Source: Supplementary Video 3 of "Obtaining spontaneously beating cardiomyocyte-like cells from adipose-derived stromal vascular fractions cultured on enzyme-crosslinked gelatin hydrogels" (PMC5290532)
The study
The authors isolate the stromal vascular fraction (SVF), a mixed population of unexpanded cells, from inguinal fat of 4-6-week-old Sprague-Dawley rats. They culture it on gelatin hydrogel crosslinked with microbial transglutaminase, in medium with 10% serum and ascorbic acid but no added cytokines, and test whether any cells take on heart-muscle features. Plain tissue culture plates are the control.

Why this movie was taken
It is one of three movies (1 to 3) cited together for following live SVF cultures over about two weeks of differentiation; a separate movie shows native cardiomyocytes. It is a single transmitted-light view, apparently from the inverted phase-contrast microscope, with no stain or fluorescent marker. The paper describes both elongated and round cells in these cultures. Not stated for this file: culture day, frame rate, scale, and how it differs from movies 1 and 2. Gelatin hydrogel is inferred from the text. No clock or scale bar is printed; many frames are duplicates.

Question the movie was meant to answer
Do any cells in the culture move or change shape on their own and, if so, which ones, and with what timing relative to one another?

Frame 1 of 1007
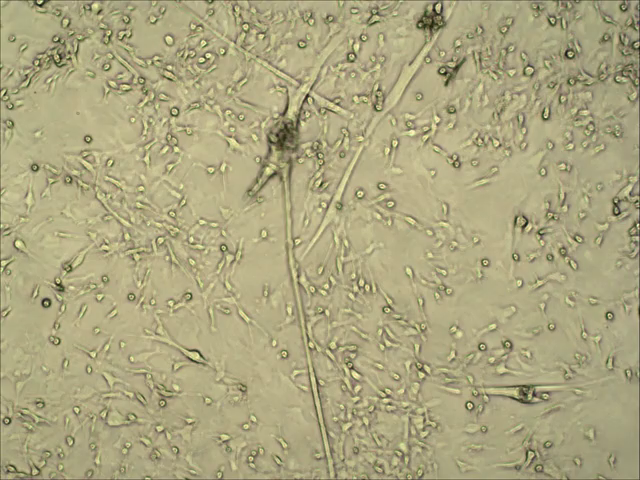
This culture holds the stromal vascular fraction of rat inguinal fat, typically a mixture of stromal progenitors, vascular cells, pericytes and immune cells. In this field, many small round or spindle-shaped cells, some bearing thin processes, lie between a few far larger, elongated, strap-like structures. One of these runs down from a dense, dark clump that also sends out a stubby branched arm and a broad upper extension; a slimmer strap crosses that extension and a thin process reaches the clump's side. Another strap passes obliquely beside it, and a shorter one with a dark, swollen middle lies apart. The straps are probably muscle-like cells, perhaps formed by fusion, with the clump being aggregated cells or debris at their attachment. Without a stain, shape alone cannot separate cardiac-like cells from skeletal myotubes: rat myotubes are also elongated, sometimes branched, and contract spontaneously [PMC5095645], and mouse fat SVF has given both kinds of tube-shaped cell [PMC4206990].

In known muscle cells, membrane depolarisation raises cytosolic calcium, and actin-myosin filaments then shorten the cell; gap junctions let cardiac cells share the signal and beat together. The movie asks whether any cell here contracts without added cytokines, and whether separate cells keep a common rhythm. Cells pulled passively by a contracting neighbour must be told apart from active ones. This single frame shows the cells attached and spread, with elongated structures already formed, but cannot yet show whether any is active.

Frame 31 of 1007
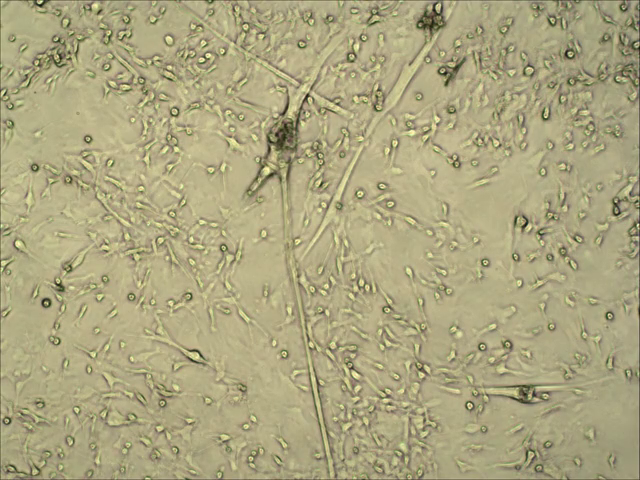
The clump-bearing strap is the first structure here to show activity, probably a contraction or change of tension that tilts or lifts part of it. By mid-interval its middle stretch gains darker, slightly uneven edges while the clump and arm still look loose. In the next distinct image the clump's outline tightens, the base of the stubby arm broadens and brightens, and the strap pales from just below the clump to beyond the tip of the oblique strap. In unstained transmitted light, such a change with little sideways displacement fits movement in depth. Because distant small cells stay sharp and stationary, a refocus or drift of the whole dish is unlikely.

The clump shifts very slightly toward its upper extension, and the crossing strap and the thin process at its side are tugged the same way, most strongly at the contact. These two are therefore probably pulled passively. Shortening of the upper extension could move the clump so, as could the long strap giving way, so the force source is unclear. The oblique strap and the short one with the swollen middle show no clear response. Each image is repeated over many frames, so the speed of the change is not recorded.

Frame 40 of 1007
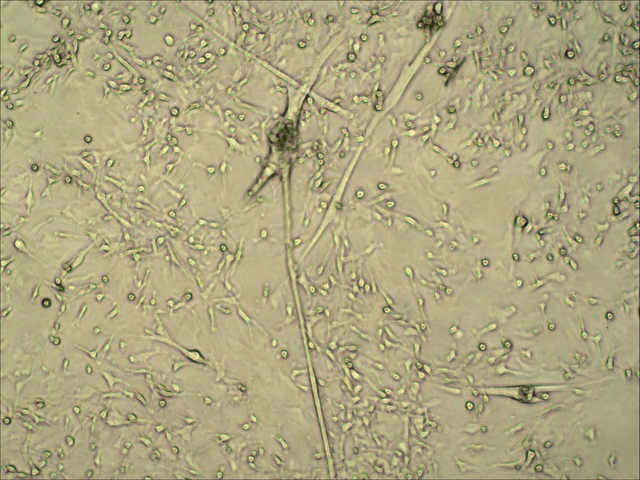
The clump-bearing strap returns to a looser pose, completing the first excursion seen in this movie. The clump spreads slightly and slides back toward the long strap, the broad bright base of the stubby arm narrows, and the strap below regains crisper edges. The crossing strap and the thin process beside the clump slip back with it. The earlier shift was therefore reversible rather than lasting detachment or remodelling, and these neighbours follow as if tethered.

This is probably relaxation. In known muscle cells, relaxation follows when calcium is pumped back into the sarcoplasmic reticulum and myosin lets go of actin; elastic recoil from the attachments then restores length. Neither calcium nor the filaments are visible here. Since the clump moves toward the long strap, the strap could instead be shortening now, so which pose is the resting one remains an inference.

The oblique strap and the short swollen strap show no clear matching response. One cycle shows neither a rhythm nor whether the cell is cardiac-like or a skeletal myotube.

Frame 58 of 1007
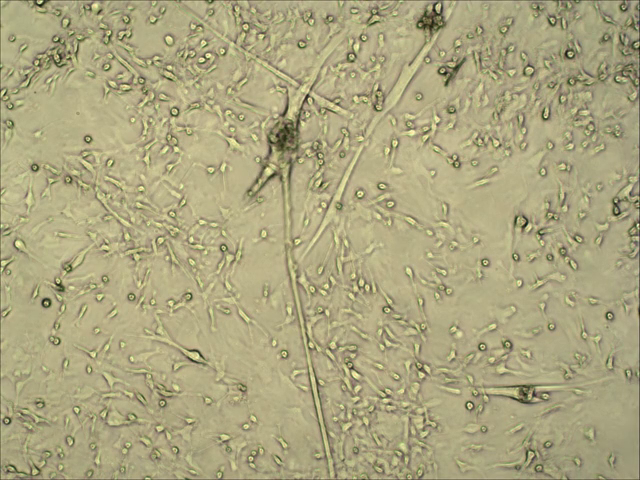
The clump-bearing strap shows no new state over this interval: the clump remains spread, the base of the stubby arm narrow and the strap below it fairly crisp. Nearly the whole interval repeats one image, however, so this is not evidence that the cell paused. It could have rested, or passed through one or more unseen cycles.

If the loose pose is rest, a muscle-like cell would be caught here between activations, with cytosolic calcium low and few myosin heads pulling. In known cells such a state ends when a pacemaker-like depolarisation reaches threshold, but no electrical or calcium signal can be read here.

For the same reason, the unchanged look of the oblique strap, the short swollen strap and the small cells adds no information about shared timing.

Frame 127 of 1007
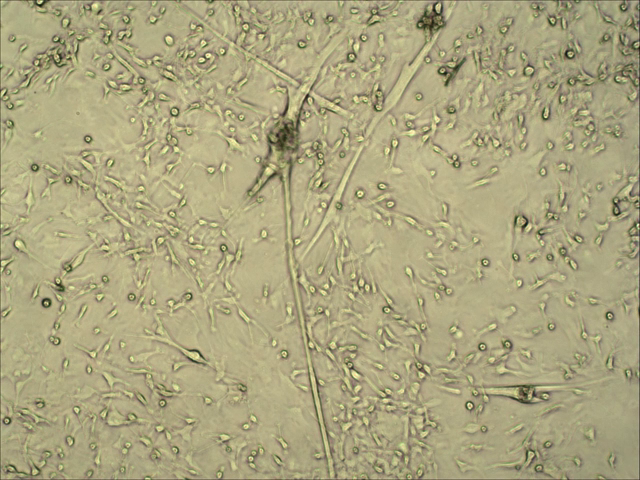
The clump-bearing strap probably passes through at least two contraction-and-release cycles. Near the start it is caught briefly in a tight pose, with the clump drawn in, the arm's base broad and bright and the strap scalloped. It then appears loose with a smooth, pale strap, the strap's dark edges return while the clump is still loose, and it becomes clearly scalloped as the arm begins to broaden. Next the clump and arm are fully drawn in while the middle and lower strap pale, and by the end the arm is narrow and the clump spread again.

The strap thus takes part, ahead of the arm in both darkening and paling, so the activity is not confined to the clump and arm. Recurrence at the same junction argues against chance detachment and fits repeated activation. In known muscle cells, each activation needs a new calcium rise and each release its removal, but neither is visible here. Repeated images hide how long each state lasts, so a cardiac-like beat and a myotube's twitch cannot be told apart.

The crossing strap and the thin process move with the clump; the oblique strap and the short swollen strap show no clear response.

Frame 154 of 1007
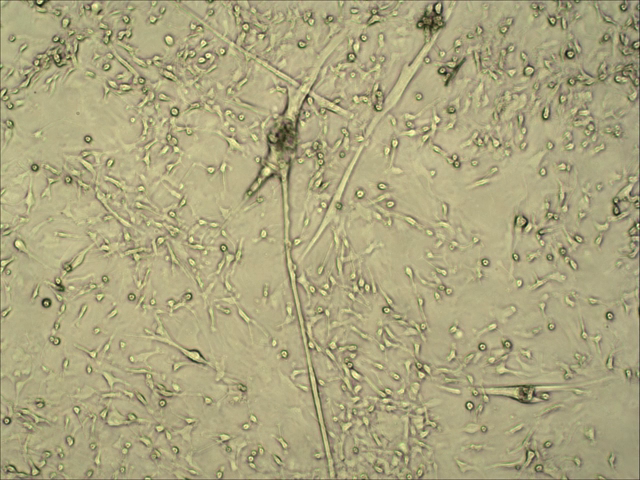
The clump-bearing strap probably enters another activation. From the loose pose, the strap first becomes scalloped and dark-edged while the arm's base has only partly broadened. By the end the clump's outline is tight, the arm's base broad and bright and the strap still uneven and slightly kinked. No release is visible yet.

Uneven shortening along the strap could produce this outline, with calcium-triggered actin-myosin pulling harder in some segments. A passive strap could also buckle when slack, or fixed bumps on its surface could simply come into focus as it moves in depth, so the force source remains open.

A pair of small cells a short distance beside the upper strap shifts sideways very slightly with these changes, and the crossing strap is tugged at its contact, so some strain does reach attached neighbours. The oblique strap, close to the kinked region, and the short swollen strap show no clear response, so proximity alone does not appear to couple them mechanically or electrically.

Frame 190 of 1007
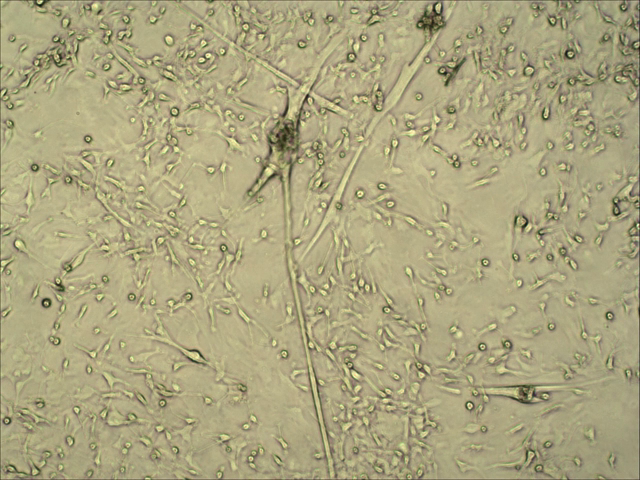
The clump-bearing strap probably releases here, strap before arm. In the kinked pose the arm's base is broad and bright; the strap's uneven outline then smooths and pales while the arm is still broad, and only by the end has the arm narrowed and the clump loosened. Strap and arm change at different points of the sequence, so a single rigid tilt of the whole structure is less likely; different parts probably shorten and lengthen separately, or tension passes between them with a lag. The strap also led on the way in, which fits one lagged sequence.

If local shortening produced the kinks, straightening would mean that myosin is releasing actin as calcium is cleared from those segments. A slack, passive strap pulled taut again would look the same. The clump meanwhile settles back toward the long strap, taking the crossing strap with it.

The oblique strap and short swollen strap show no clear response, so recurrent activity still belongs to this one structure and what is attached to it.

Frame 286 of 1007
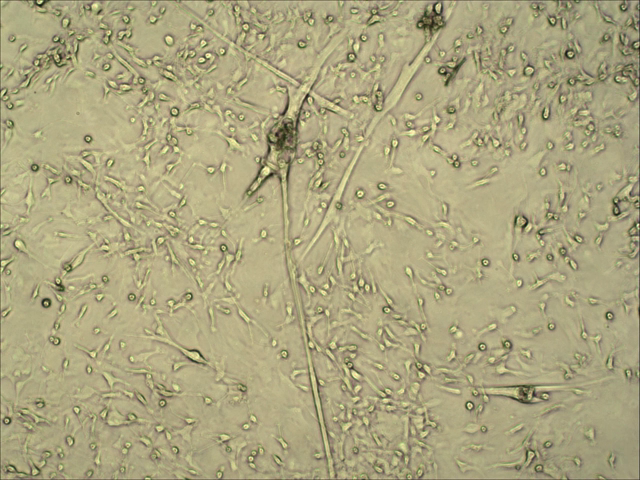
The clump-bearing strap probably completes another cycle and is caught in a further one. From the loose pose, the strap becomes strongly scalloped while the clump and arm are only partly drawn in. It is next smooth and pale with the arm partly released. The clump and arm then look fully loose while the strap regains dark, slightly uneven edges, and finally the clump is tight, the arm's base broad and bright and the strap pale again. No release follows within the interval.

The unevenness seen while the arm is loose is probably the strap's early part of the next cycle rather than slow release left over from the last, because the strap had already smoothed in between. The strap's lead over the arm is thus kept. The recurring change, with the clump shifting only slightly, supports repeated internal force generation, probably by calcium-triggered actin-myosin.

The oblique strap and short swollen strap show no clear response, weakening the case for effective coupling; the crossing strap still follows the clump passively. Spontaneous repetition fits either a cardiac-like cell or a skeletal myotube.

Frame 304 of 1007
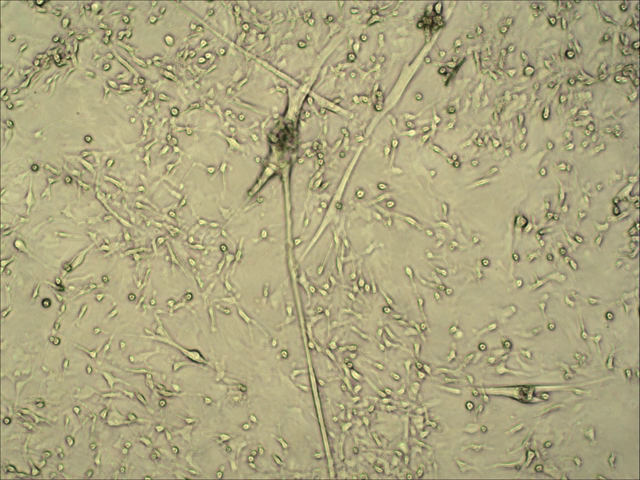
The clump-bearing strap probably releases here. It is first seen with the clump and arm drawn in and the strap pale, and then with the clump spread, the bright base of the stubby arm narrowed, and the strap straight and somewhat darker-edged.

Only these two states are recorded, so the order in which arm and strap recovered cannot be read. The strap was already smooth while the arm was still engaged, and it changes further as the arm lets go; this fits the strap-first release seen before and does not show a simultaneous one. Falling calcium along the structure would let myosin release, and passive recoil or loss of pull at one site would look the same.

The clump moves back toward the long strap and the crossing strap follows it slightly. The oblique strap and the short swollen strap show no clear shift, so even this change in tension moves only attached neighbours visibly.

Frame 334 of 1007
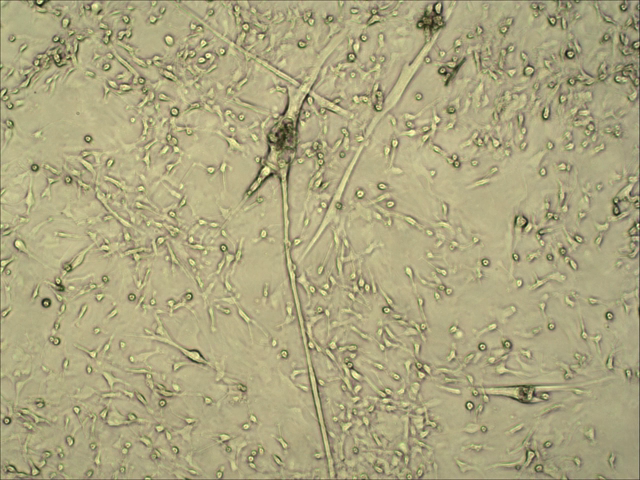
The clump-bearing strap is probably caught in two different parts of its cycle before the interval ends in renewed activation. From the loose pose, it next appears with a very smooth, pale strap while the clump and arm are partly drawn in, the look of a strap that has let go ahead of the arm. By the end the clump has a tight, dark outline, the base of the stubby arm is bright and the strap is narrow and finely scalloped. No release is visible yet.

An activation may have passed unseen between the loose and pale states, because long stretches repeat a single image. For the same reason this interval cannot show that arm and strap start together, or that a signal spreads quickly along the cell. The scalloping fits uneven shortening between segments, but also a slackened strap or surface bumps brought into focus.

The oblique strap and short swollen strap again show no clear response, so the activity remains confined to this structure and its attachments.

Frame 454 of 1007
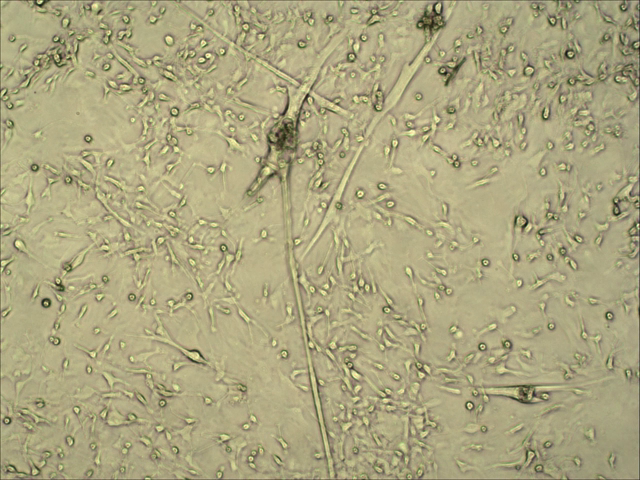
The clump-bearing strap probably alternates repeatedly between a scalloped and a smooth state. It begins narrow and scalloped, smooths and pales while the base of the stubby arm is still broad, and turns scalloped again. It later pales and becomes scalloped a second time, and by the end is smooth and pale once more, with the arm's base narrower and duller. The arm looks broad in most of these images, dipping slightly as each scalloping returns.

The strap therefore passes from one state to the other more often than the arm seems to loosen. With so few distinct images, brief arm releases were probably missed, so this does not show that the arm stayed contracted throughout. A lag between strap and arm within one cycle is enough to explain it. Local differences in calcium-triggered pulling could cause that lag, as could a slack strap being pulled straight.

Because the strap can be pale with the arm in either state, its paleness alone does not mark contraction or rest, and cycles cannot be counted.

The oblique strap and short swollen strap show no clear response, so repeated changes still recruit no visible partner.

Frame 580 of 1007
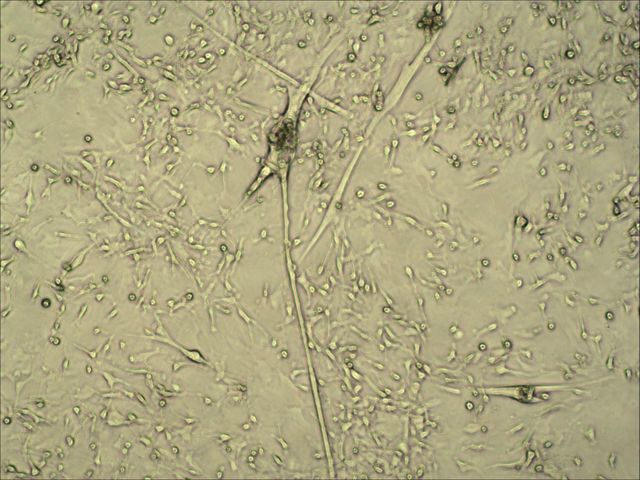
The clump-bearing strap probably goes through one full cycle and starts another. From its pale state, the strap regains dark edges while the clump and arm are loose; the arm's base then broadens and brightens as the strap becomes scalloped. The strap next smooths and pales with the arm still broad. The clump and arm then release clearly, leaving the strap straight, before the strap becomes scalloped with the arm half drawn in, and finally both are fully engaged.

The strap changes before the arm both on engaging and on releasing, so the arm is unlikely to drive every cycle. The images so far fit one repeated sequence with a constant lag between the parts. Calcium-triggered shortening that starts in the strap could explain it, as could movement of a passive strap that follows pull elsewhere with a delay; the force source remains unresolved.

The crossing strap and thin process again move with the clump, while the oblique strap and short swollen strap show no clear response. The apparent irregularity comes largely from sparse images, so it is not evidence of an irregular rhythm.

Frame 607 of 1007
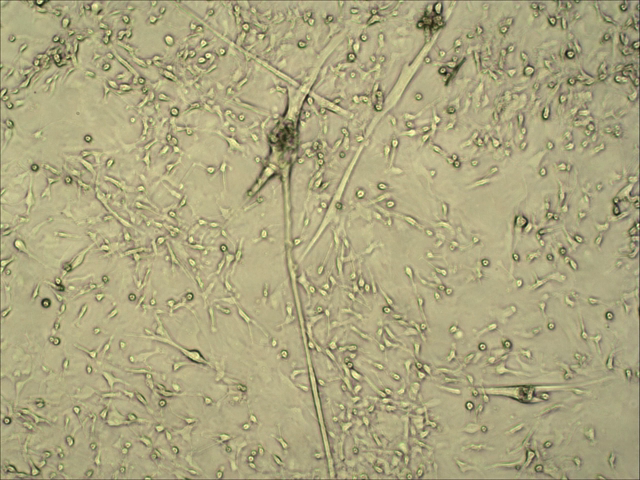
The clump-bearing strap probably releases its latest activation in stages, ending close to its loose pose. The strap loses its scalloping first, becoming smooth and pale while the base of the stubby arm is still broad and bright. The arm's base then narrows and the clump loosens, and the strap, still straight, regains darker edges.

This strap-then-arm order matches the other releases in which an intermediate state was recorded. If scalloping marks uneven shortening, the strap's myosin probably lets go before the arm's, because calcium is cleared sooner there. Alternatively, continued pull from the clump and arm could draw a slack strap straight and tilt it slightly out of focus, making it pale until that pull ends. The edges darkening only after the arm relaxes fits this second view, but does not prove it.

The clump's attached neighbours slip back with it. The oblique strap and short swollen strap show no clear response, so the release remains local.

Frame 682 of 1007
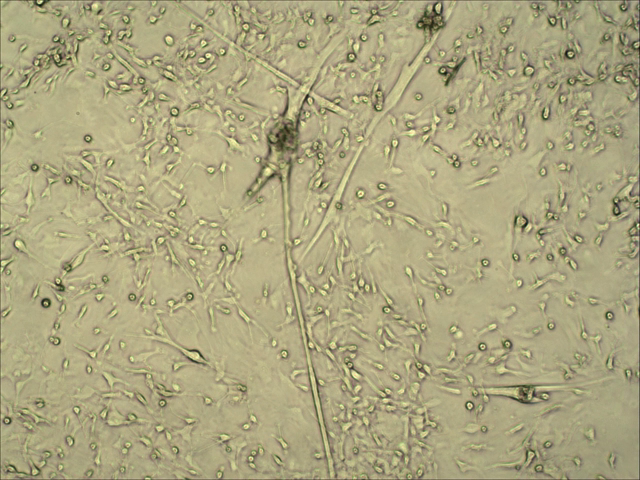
The clump-bearing strap probably activates, releases fully and starts again. The strap is already strongly scalloped in the first new state, while the clump is only partly drawn in; the clump then tightens and the arm's base becomes fully broad and bright. In the next state the strap is smooth and pale and the clump and arm have loosened, and by the end the strap has regained dark, slightly uneven edges with the clump still loose.

The strap therefore leads again, and release is not partial: the arm falls back to about the looseness it had when the movie opened. The late unevenness is probably the strap's start of another cycle. Activation beginning in the strap and then loading the clump would fit, with calcium removal and recoil following in the same order, though a passive strap responding with a lag to pull elsewhere could produce the same sequence.

The crossing strap follows the clump slightly. The oblique strap and short swollen strap show no clear response, so no visible partner is recruited.

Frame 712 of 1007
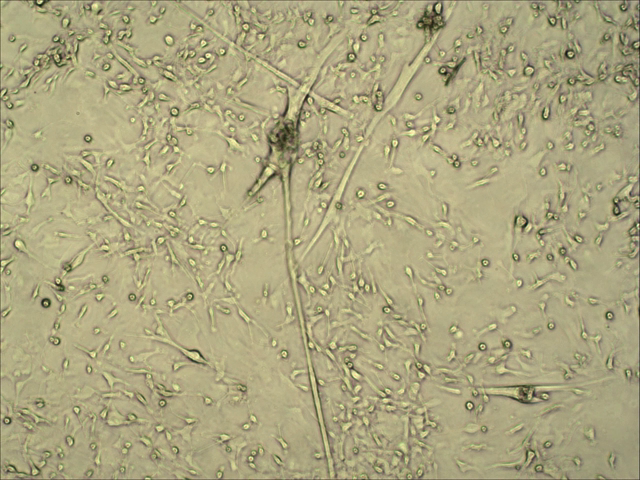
The clump-bearing strap probably goes through another activation and release. The unevenness at the end of the last interval was therefore more likely the start of this activation than leftover tension. First the strap becomes clearly scalloped and dark-edged while the arm's base brightens and its outline sharpens. The strap then smooths and pales while the arm and clump stay engaged. Only at the end does the arm's base dull and narrow and the clump loosen, as the straight strap regains darker edges.

The strap-first, arm-later order has now held wherever an intermediate state was recorded, which points to one stereotyped cycle with a fixed lag. Earlier calcium removal in the strap could explain it. So could continued pull from the clump and arm that straightens and tilts a slack strap; the edges again darken only as that pull fades, which fits this second view.

The oblique strap and short swollen strap show no clear matching response.

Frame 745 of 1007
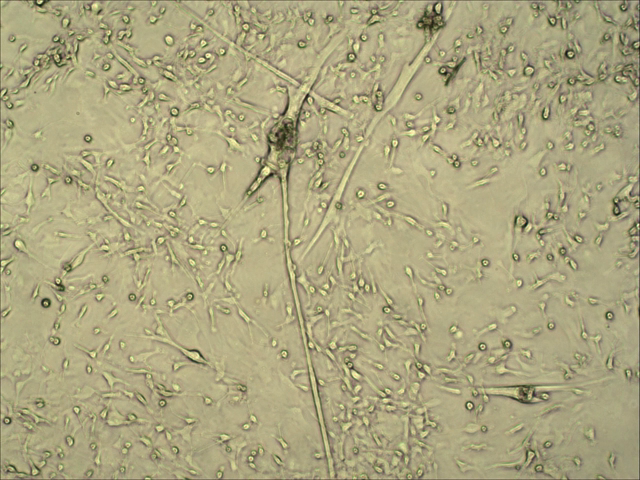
The clump-bearing strap probably begins another activation, with the strap engaging before the clump and arm. From the loose pose with a straight strap, the strap turns scalloped and sharper-edged while the arm's base has only half broadened and the clump is still loose. At the end the clump draws in and the arm's base is fully broad and bright, with the strap still clearly scalloped. No release is visible yet.

This repeats the strap-first onset, here from the loose pose. Pull from the arm alone therefore cannot easily explain the early scalloping. Calcium-triggered shortening beginning in the strap and then spreading or loading the clump could do so, but so could a pull at the strap's far end beyond the field. As the clump draws in it also shifts slightly toward the upper extension, which strap shortening alone would not do; the upper extension may be shortening in its turn, or the strap beginning to lengthen.

The oblique strap and short swollen strap show no clear response.

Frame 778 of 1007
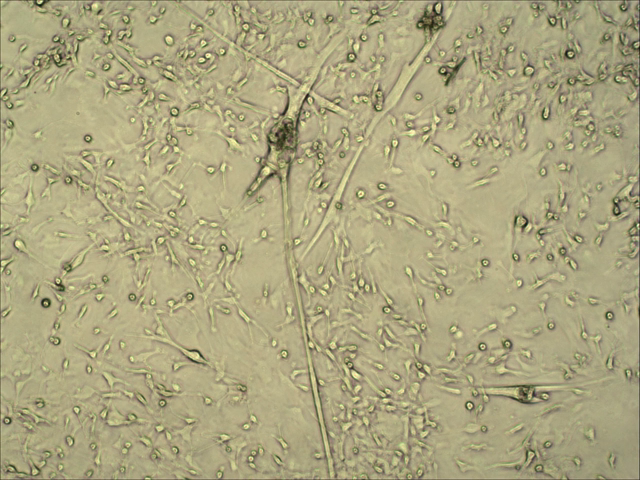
The clump-bearing strap probably begins to release this activation, with the strap again letting go before the arm. From its scalloped, dark-edged shape, the strap smooths and pales, while the clump remains drawn in and the base of the stubby arm stays broad, though slightly duller, so release is incomplete.

The paling runs from the clump past the oblique strap and into the lower strap, with crisper edges only farther down. If the upper span is loosely attached and the far part held to the substrate, continued pull from the clump and arm could draw that span straight and lift it slightly out of focus. Earlier calcium removal there, letting myosin release actin, could also smooth it; attachment and calcium cannot be seen here.

Most small cells beside the paling span stay sharp and almost in place, so this is not a change of focus of the dish. The oblique and short swollen straps show no clear response.

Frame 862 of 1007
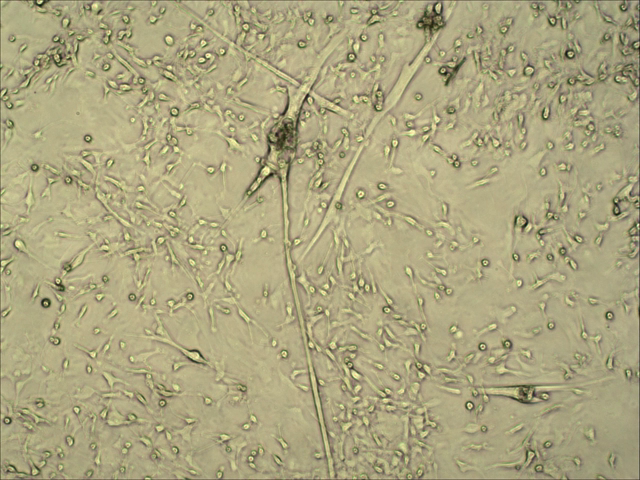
The clump-bearing strap probably completes its release and then activates twice. At the start the arm's base narrows and the clump spreads while the strap regains darker edges. Strap and arm are next seen fully engaged, the strap scalloped and the arm's base bright and sharp. The strap then smooths and pales with the arm still broad, returns scalloped with the arm and clump only partly drawn in, and ends with both fully engaged.

The arm does loosen at the outset, so this stretch does not show a sustained contraction with the strap cycling over it. A second arm release between the pale and the newly scalloped state is likely, because the clump is looser in the latter, but no image caught it. Nothing here therefore resembles the fused twitches of known skeletal muscle, and the sequence gives no lean toward a myotube or a cardiac-like cell.

The clump's attached neighbours move with it, while the oblique strap and short swollen strap show no clear response.

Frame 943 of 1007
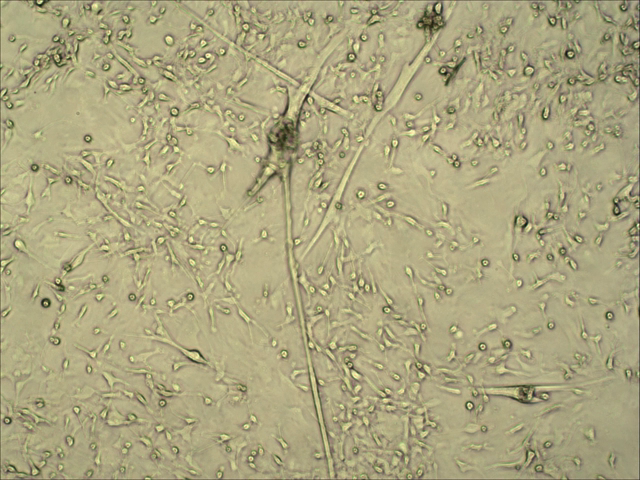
The clump-bearing strap probably releases, activates again and releases once more. At first the strap is uneven with the arm's base bright and sharp. The arm is next seen dull and narrow, the clump's outline soft and the strap smoother, though its edges are still dark. Engagement returns with the strap scalloped and the arm's outline sharpening before the clump is fully drawn in; both then reach the full active shape, and the interval ends loose, with a smooth strap.

The two releases show only their start and end states, so whether strap and arm let go together cannot be read. The return, where an intermediate was caught, again has the strap ahead of the clump. This fits calcium-triggered shortening that begins along the strap, or a passive strap whose movement leads for mechanical reasons. The cell type stays open.

The crossing strap and thin process follow the clump through both releases. The oblique strap and short swollen strap show no clear response, so the cycling still recruits no visible active partner.

